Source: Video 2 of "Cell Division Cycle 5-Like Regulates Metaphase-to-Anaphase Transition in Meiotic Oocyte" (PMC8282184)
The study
The authors knock down Cdc5L by injecting siRNA into fully grown mouse oocytes at the germinal vesicle stage, hold them in IBMX for 24 h, then release them and test what Cdc5L does in the first meiotic division.

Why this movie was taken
It follows securin, an inhibitor of separase, in living oocytes. Oocytes were injected with Cdc5L siRNA (if part B) and mRNA for mCherry-tagged securin; red brightness reports the amount of tagged securin. One field with several oocytes, a single red channel, spinning disk confocal. The printed clock runs from 0:00:00 to 17:30:02 (h:min:s); the methods give intervals of 30 or 10 min, without saying which was used here. Scale bar 50 µm.

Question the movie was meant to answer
How does the securin signal in each oocyte behave over time after release from IBMX?

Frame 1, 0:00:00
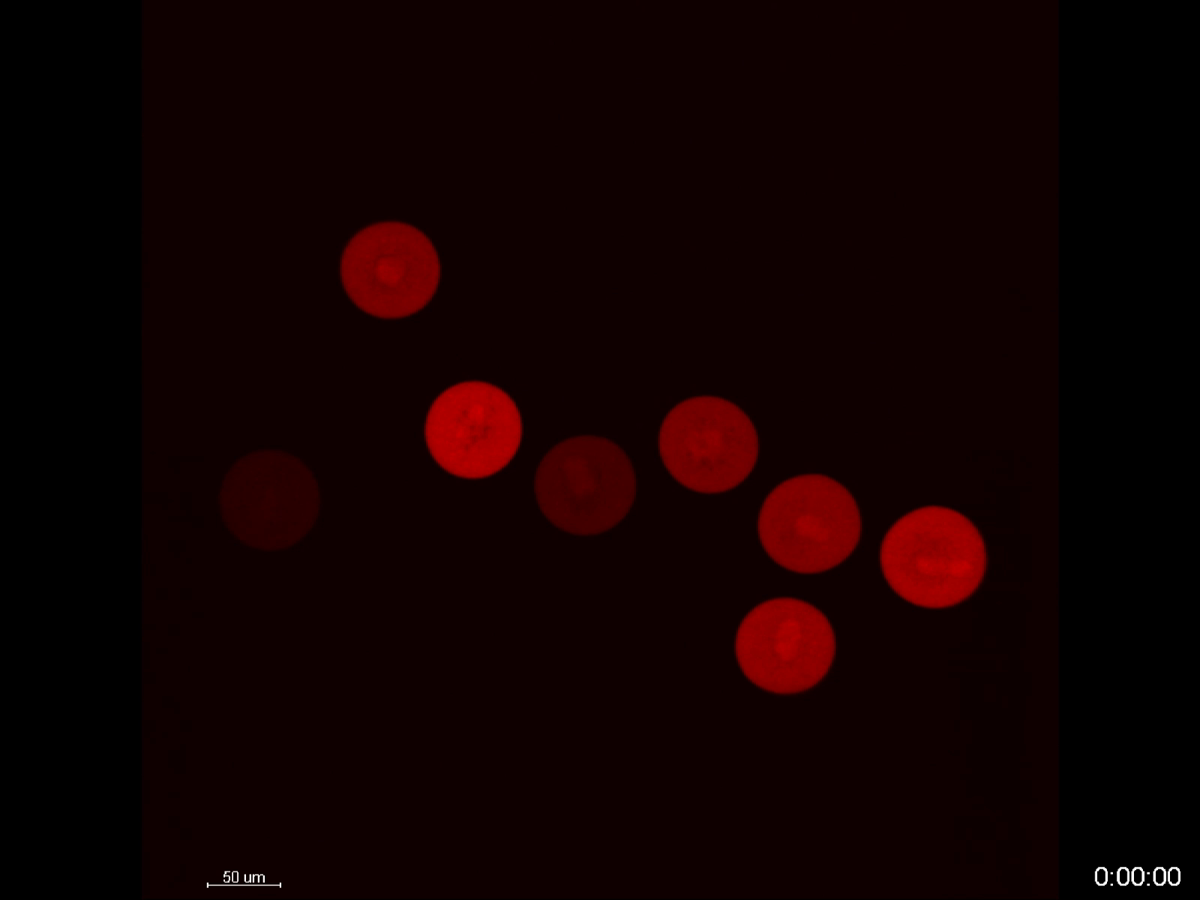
These are eight mouse oocytes, each about 70 µm across, carrying mCherry-securin translated from injected mRNA. Securin holds separase inactive. In normal meiosis I, homologous chromosomes stay joined by cohesin on their arms while APC/C-Cdc20 tags securin and cyclin B1 for proteasomal destruction. In mouse oocytes that destruction can begin in late prometaphase, with the spindle checkpoint still active, about two hours before separase switches on (PMC8280194). Separase then cuts the cohesin subunit Rec8, the homologues part and a polar body is extruded. The reporter's level is thus a balance: translation raises it, and APC/C activity lowers it. Cdc5L is known elsewhere as a pre-mRNA splicing factor; if this is the knockdown group, the test is whether oocytes lacking it can still trigger that destruction.

At clock zero every oocyte is a single round cell with no visible polar body, and securin fills the cytoplasm. The roughly sixfold spread in brightness probably reflects different mRNA doses, so each oocyte must be judged against its own start. Most show a modestly enriched patch near the centre, elongated in some, and no sharply bounded germinal vesicle. This suggests that the nuclear envelope has already broken down. In other work securin accumulates on the meiosis I spindle (PMC8358270), so the patch is probably a spindle, though without a DNA or tubulin marker that stays a guess. One frame cannot show whether securin is accumulating or falling.

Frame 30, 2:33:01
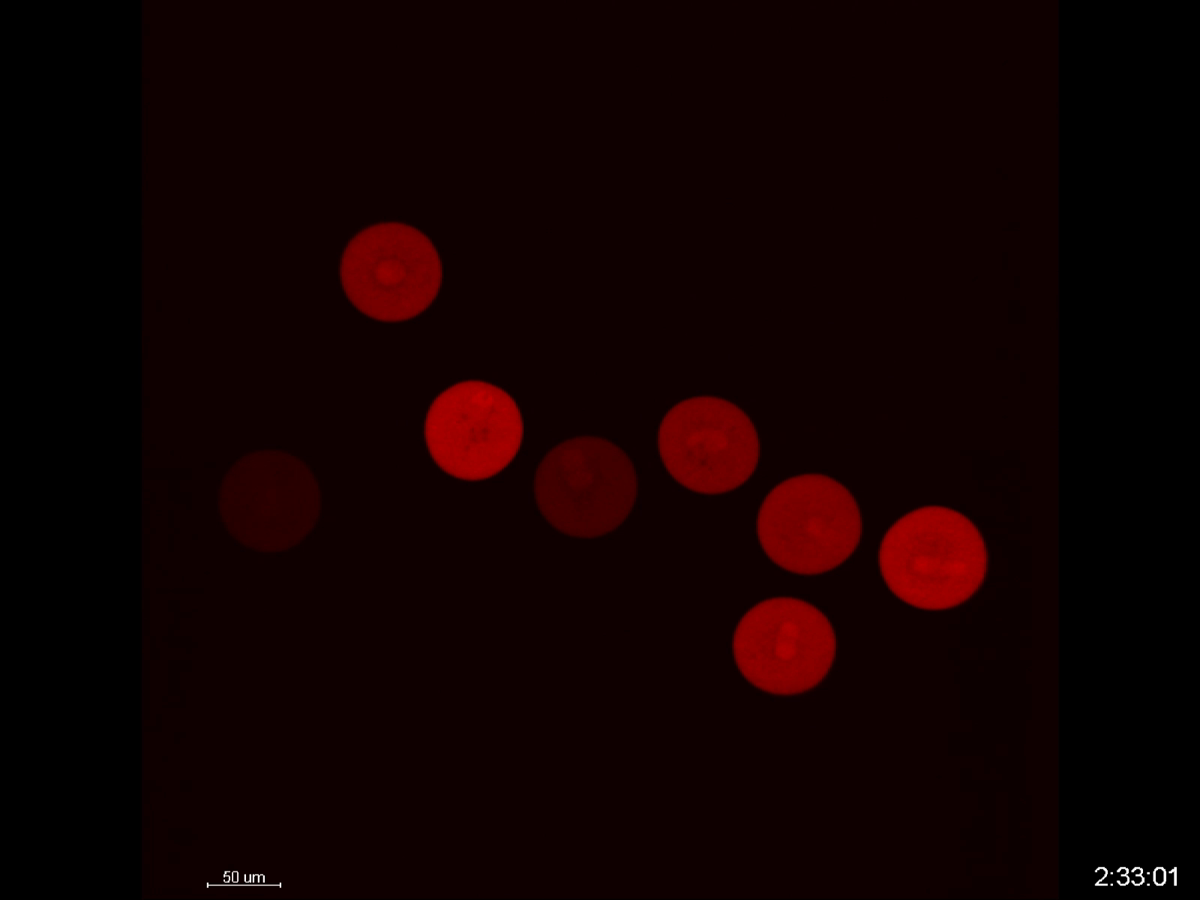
The oocytes hold their securin almost constant for two and a half hours, which argues that APC/C-Cdc20 is not yet destroying it on a large scale in any of them. The brightest oocyte loses about 7% and the others 5% or less, too little to separate from bleaching or slight turnover. Nor does the reporter clearly build up, so new translation is probably slow or offset by turnover. All eight remain single cells without a polar body, as expected if separase is still inhibited.

Some cells are already moving their presumed spindles. In the second-dimmest oocyte the elongated patch shifts from about 8 to about 15 µm off centre with one end leading, while the dim zone beside it stays near the middle. In the brightest oocyte a faint patch becomes clearer and lies closer to the cortex. Mouse spindles normally form near the centre and migrate pole-first to the cortex before anaphase, so this is probably the start of migration, though a patch entering the optical section could look similar. The end oocyte of the row keeps two separate patches about 24 µm apart, and the third-brightest keeps two touching lobes. A securin plateau with a migrating spindle also fits normal prometaphase, so it does not yet show an arrest, especially as the time since IBMX release at clock zero is unknown.

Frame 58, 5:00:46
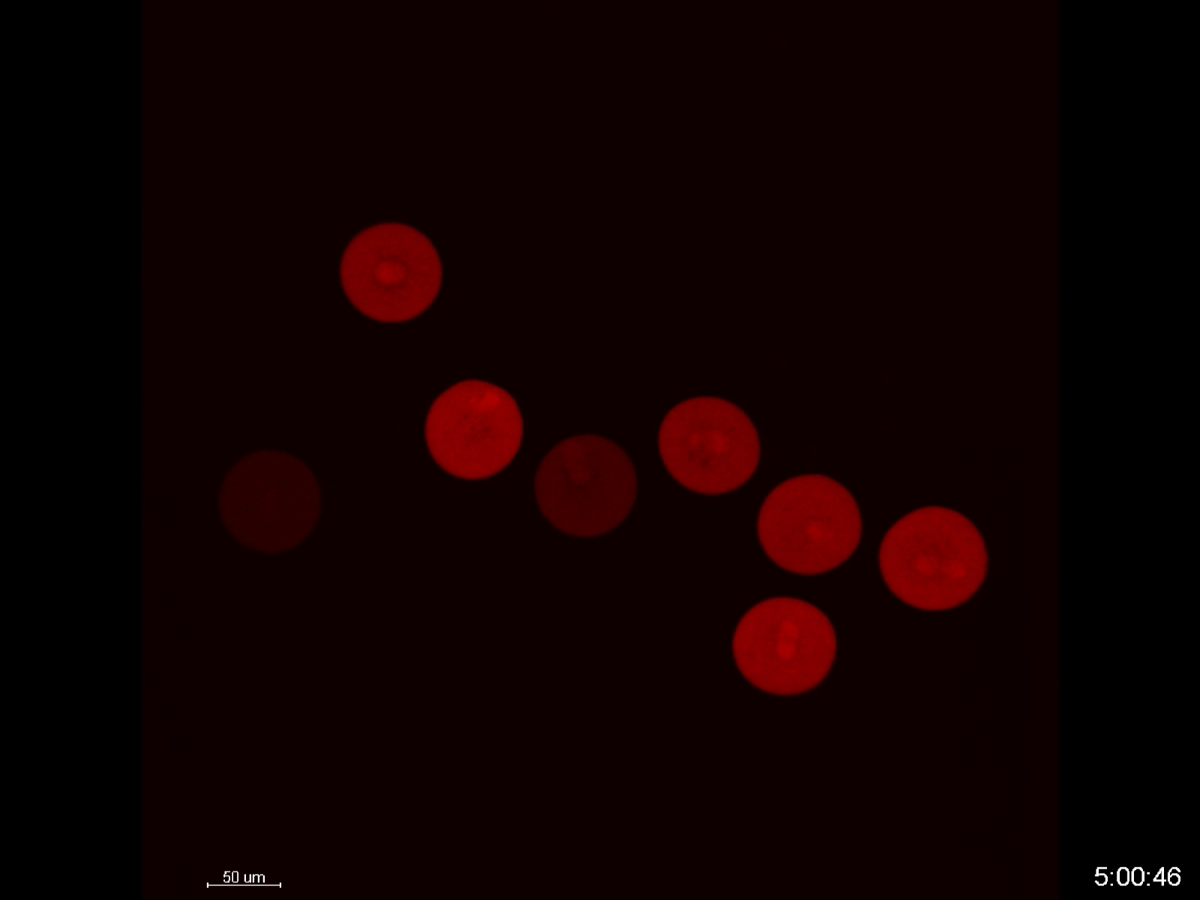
The two oocytes with the most securin have begun to lose some of it, while the others stay nearly level, so the oocytes are drifting apart in behaviour rather than entering anaphase together. Both have lost about a fifth of their starting level, most of it after about 3:45, and both still hold plenty of reporter. Bleaching alone should dim all cells by a similar fraction, so slow APC/C-driven turnover, or translation fading as the injected mRNA decays, probably contributes. In normal mouse meiosis I, securin falls steeply before polar body extrusion; nothing that steep appears here, and all eight cells remain undivided.

The second-dimmest oocyte meanwhile carries its presumed spindle towards the surface: the leading lobe moves from about 20 to 26 µm off centre, close under the cortex, with the other lobe trailing towards the middle. It does so at a constant securin level, as expected, since migration normally precedes anaphase and does not need separase. In the end oocyte a clearer dim gap separates the two patches, but their spacing stays near 23 to 24 µm. Such pairs may be the two halves of a spindle with chromosomes excluding the reporter between them, which is a guess; the steady spacing gives no sign of homologues separating.

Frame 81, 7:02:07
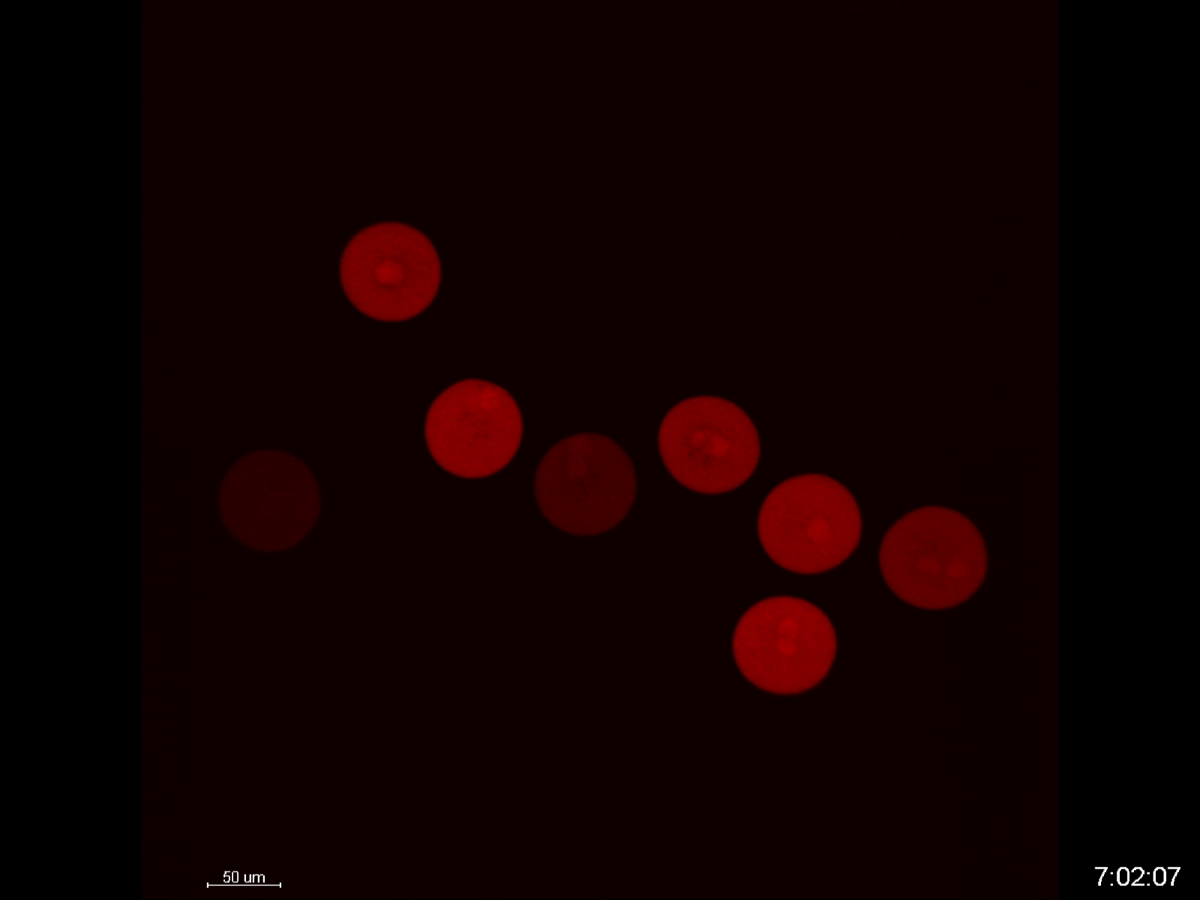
One oocyte, the end cell of the group, is now clearly losing securin, while its neighbours hold theirs almost level. Its cytoplasm dims slowly until about 5:40, then faster, and by 7:02 it is roughly a third dimmer. Neighbours under the same illumination stay bright, so bleaching cannot explain this. APC/C-driven destruction outpacing translation is the likeliest cause, switched on by this cell's own checkpoint state, because each oocyte decides independently. The other early fader has not followed it, so its earlier small loss was probably not the start of anaphase.

In normal mouse meiosis I, securin destruction takes a couple of hours, so this could be the early part of a normal decline or a weaker, partial activation. Much reporter remains, and the cell has no polar body. Its paired patches dim along with the cytoplasm but keep their spacing, so there is still no sign of homologues parting. The seven others look like cells whose APC/C is still restrained.

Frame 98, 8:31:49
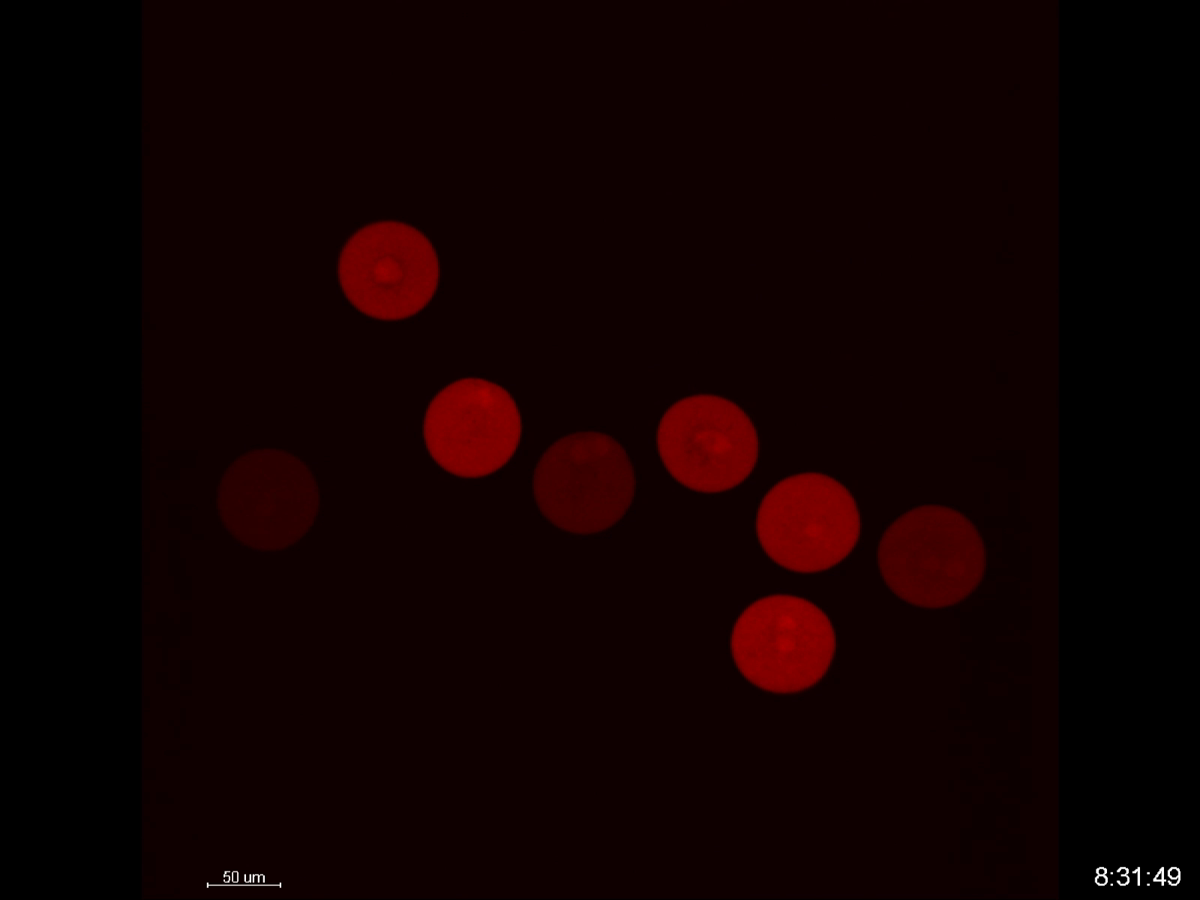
The end oocyte keeps destroying securin at an almost constant proportional rate, losing a further 30% or so by 8:31, about a tenth or slightly more every half hour. There is no pause and no acceleration. From 80% to 45% of its starting level it takes about 2.9 hours; in the companion control movie, the oocytes that fall that far cross the same range in about 1.1 to 2.2 hours. Its APC/C is therefore probably active but weaker, or opposed by more translation, than in a normal metaphase-to-anaphase transition. In other work, oocytes with the checkpoint held on by nocodazole still lose securin gradually, though late (PMC8280194), so slow loss does not require full checkpoint release.

Its paired patches dim in step with the cytoplasm, remain just distinguishable and do not move apart, so securin on the presumed spindle is probably lost with the rest. The cell stays round, with no visible polar body. Reporter brightness alone cannot say whether separase is free, since endogenous securin and cyclin B1-Cdk1 also restrain it.

The other seven keep their securin, but the second-dimmest reorganises. Its two lobes, one under the cortex and one pointing inward at 7:02, swing until both lie along the cortex by 8:31, still about 15 µm apart. A spindle turning parallel to the surface at a constant securin level is probably waiting there in metaphase rather than entering anaphase.

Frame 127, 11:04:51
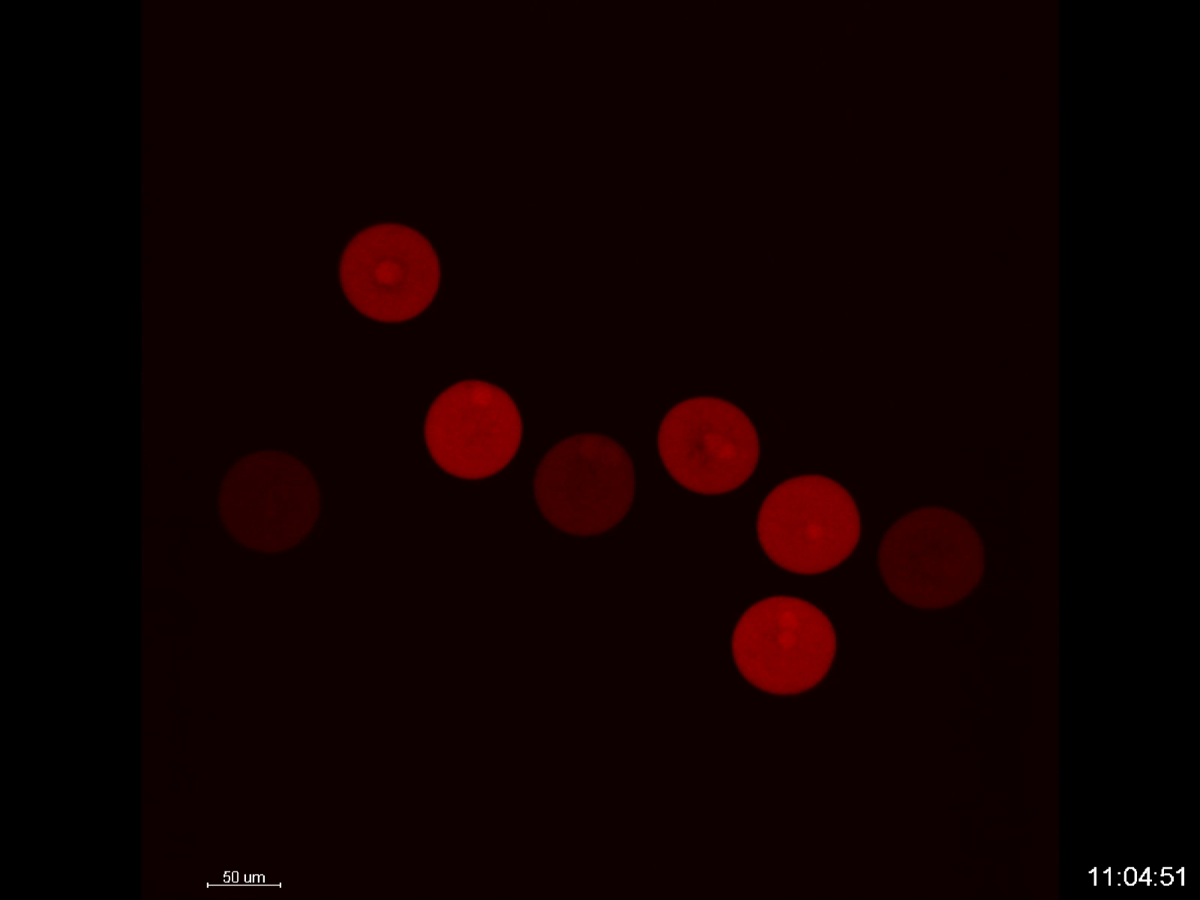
The end oocyte goes on losing securin, now more slowly, so its decline has lasted about seven hours, well beyond the 2 to 3 hours usual in normal meiosis I (PMC8358270). Its cytoplasm dims by a further 28% or so in smaller and smaller steps, and its paired patches lose contrast after about 10:00, leaving a vague dim zone. It stands at a little over a quarter of its start, within the range that control oocytes reach in the companion movie, so it has destroyed a normal amount at an abnormally slow pace. Weak, prolonged APC/C activity fits this, although basal turnover with failing translation could look similar. No polar body appears in this optical section.

The other seven keep their securin and stay single. In the third-brightest oocyte the two lobes keep their spacing, about 14 µm, while the pair begins to shift outward; in the oocyte beyond the end cell's neighbour an arched patch condenses into one compact oval. Spindles are thus still being moved and shaped without the lobes parting. In other work mouse spindles reach the cortex 4 to 7 hours after nuclear envelope breakdown and anaphase follows at 7 to 9 hours (PMC6168559). In the control movie nine of ten oocytes have begun or finished their securin fall by this clock time. A sustained block before anaphase I therefore becomes more likely here than ordinary prometaphase.

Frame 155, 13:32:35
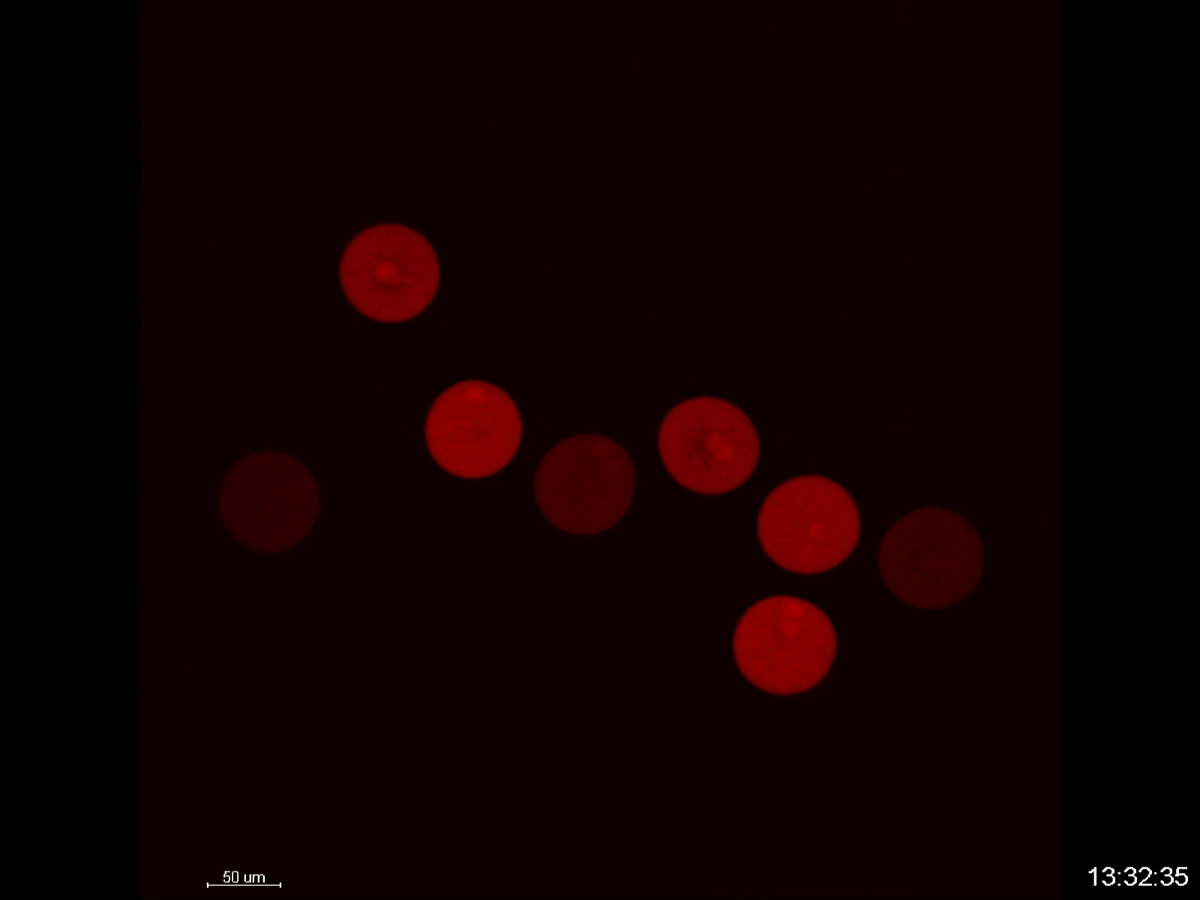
The end oocyte stops losing securin: it settles at about 27% of its starting level by about 12:00 and then holds. Either residual destruction and translation balance there, or its APC/C has been restrained again while little new reporter is made. No separate polar body is seen, but the cortex nearest its former outer patch draws in by about 2 µm and looks flattened by 13:32. In the control movie some oocytes that lose their securin also show only a flattened or notched rim in the imaged plane. A polar body above or below the section therefore cannot be excluded; a change in cortical tension is an alternative guess.

The other seven hold their levels and remain undivided. The third-brightest oocyte now moves its presumed spindle to the surface: the outer lobe goes from about 19 to 25 µm off centre and the inner from about 4 to 12 µm, while their spacing stays at 13 to 14 µm. The lobes travel together as one unit, as in pole-first spindle migration, whereas separating homologues should move apart. Migration this late, with securin high, strengthens the case for cells held in metaphase-like arrest rather than arrested in every process.

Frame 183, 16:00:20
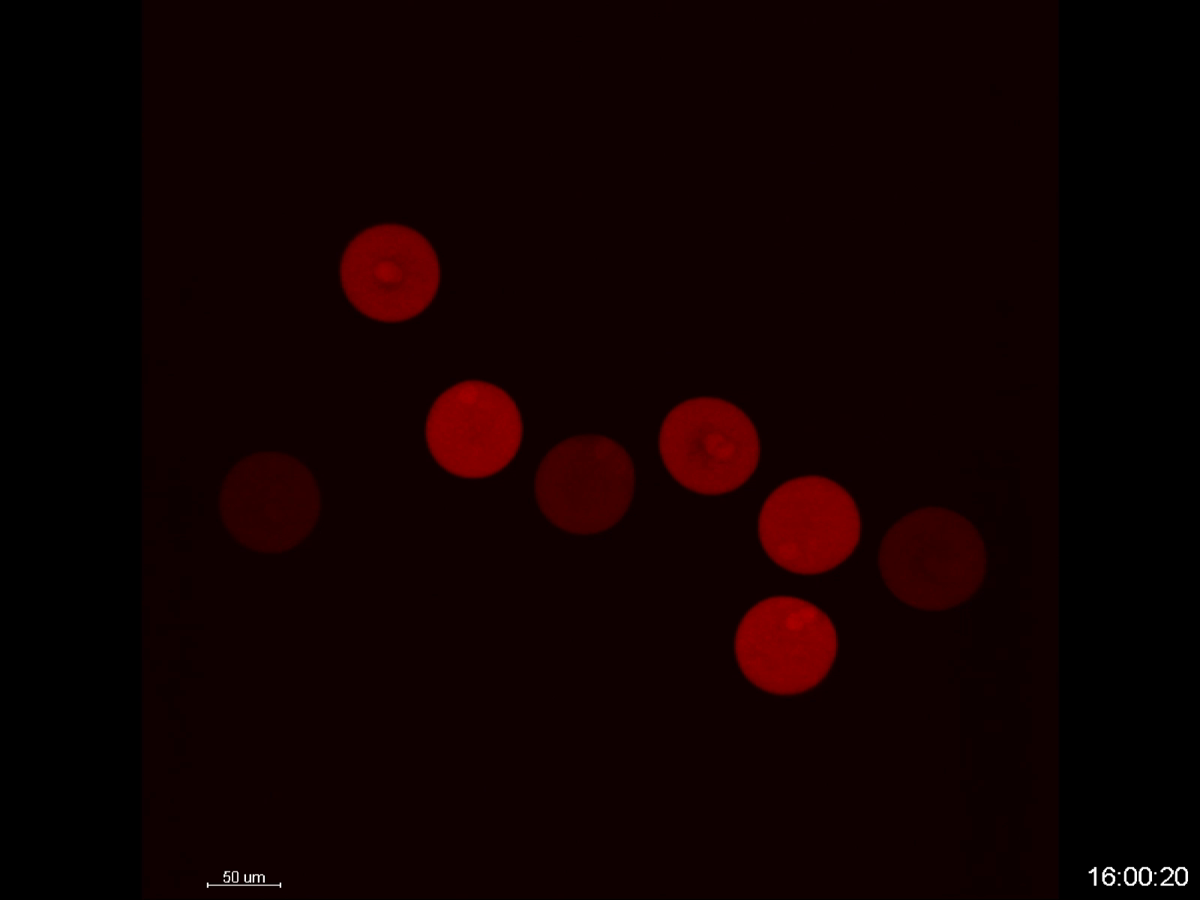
The oocytes keep their securin levels but still reorganise inside, so they look blocked before anaphase I rather than inert. All eight remain close to their 13:32 brightness, and none shows a distinct polar body. The end oocyte stays at its low level without recovering, so its settled state has now lasted about four hours; destruction and synthesis either balance there or are both slow. Its flattened side rounds out again between about 14:30 and 15:40, so whatever drew the cortex in was temporary.

In the third-brightest oocyte, whose presumed spindle has reached the surface, the paired lobes turn from pointing inward to lying more along the cortex, and by 16:00 they almost touch, about 11 µm apart. The second-dimmest oocyte made a similar turn hours earlier; in this one, too, the lobes do not widen as separating homologues should. In the end cell's bright neighbour, the old patch fades while a second one appears near the cortex by about 14:30. Both are visible together for about an hour, some 18 µm apart, so these are probably two parts of a spindle tilting through the optical section rather than one patch jumping. Actin and microtubule forces can move a spindle while separase stays inhibited, so this movement does not imply progress towards anaphase.

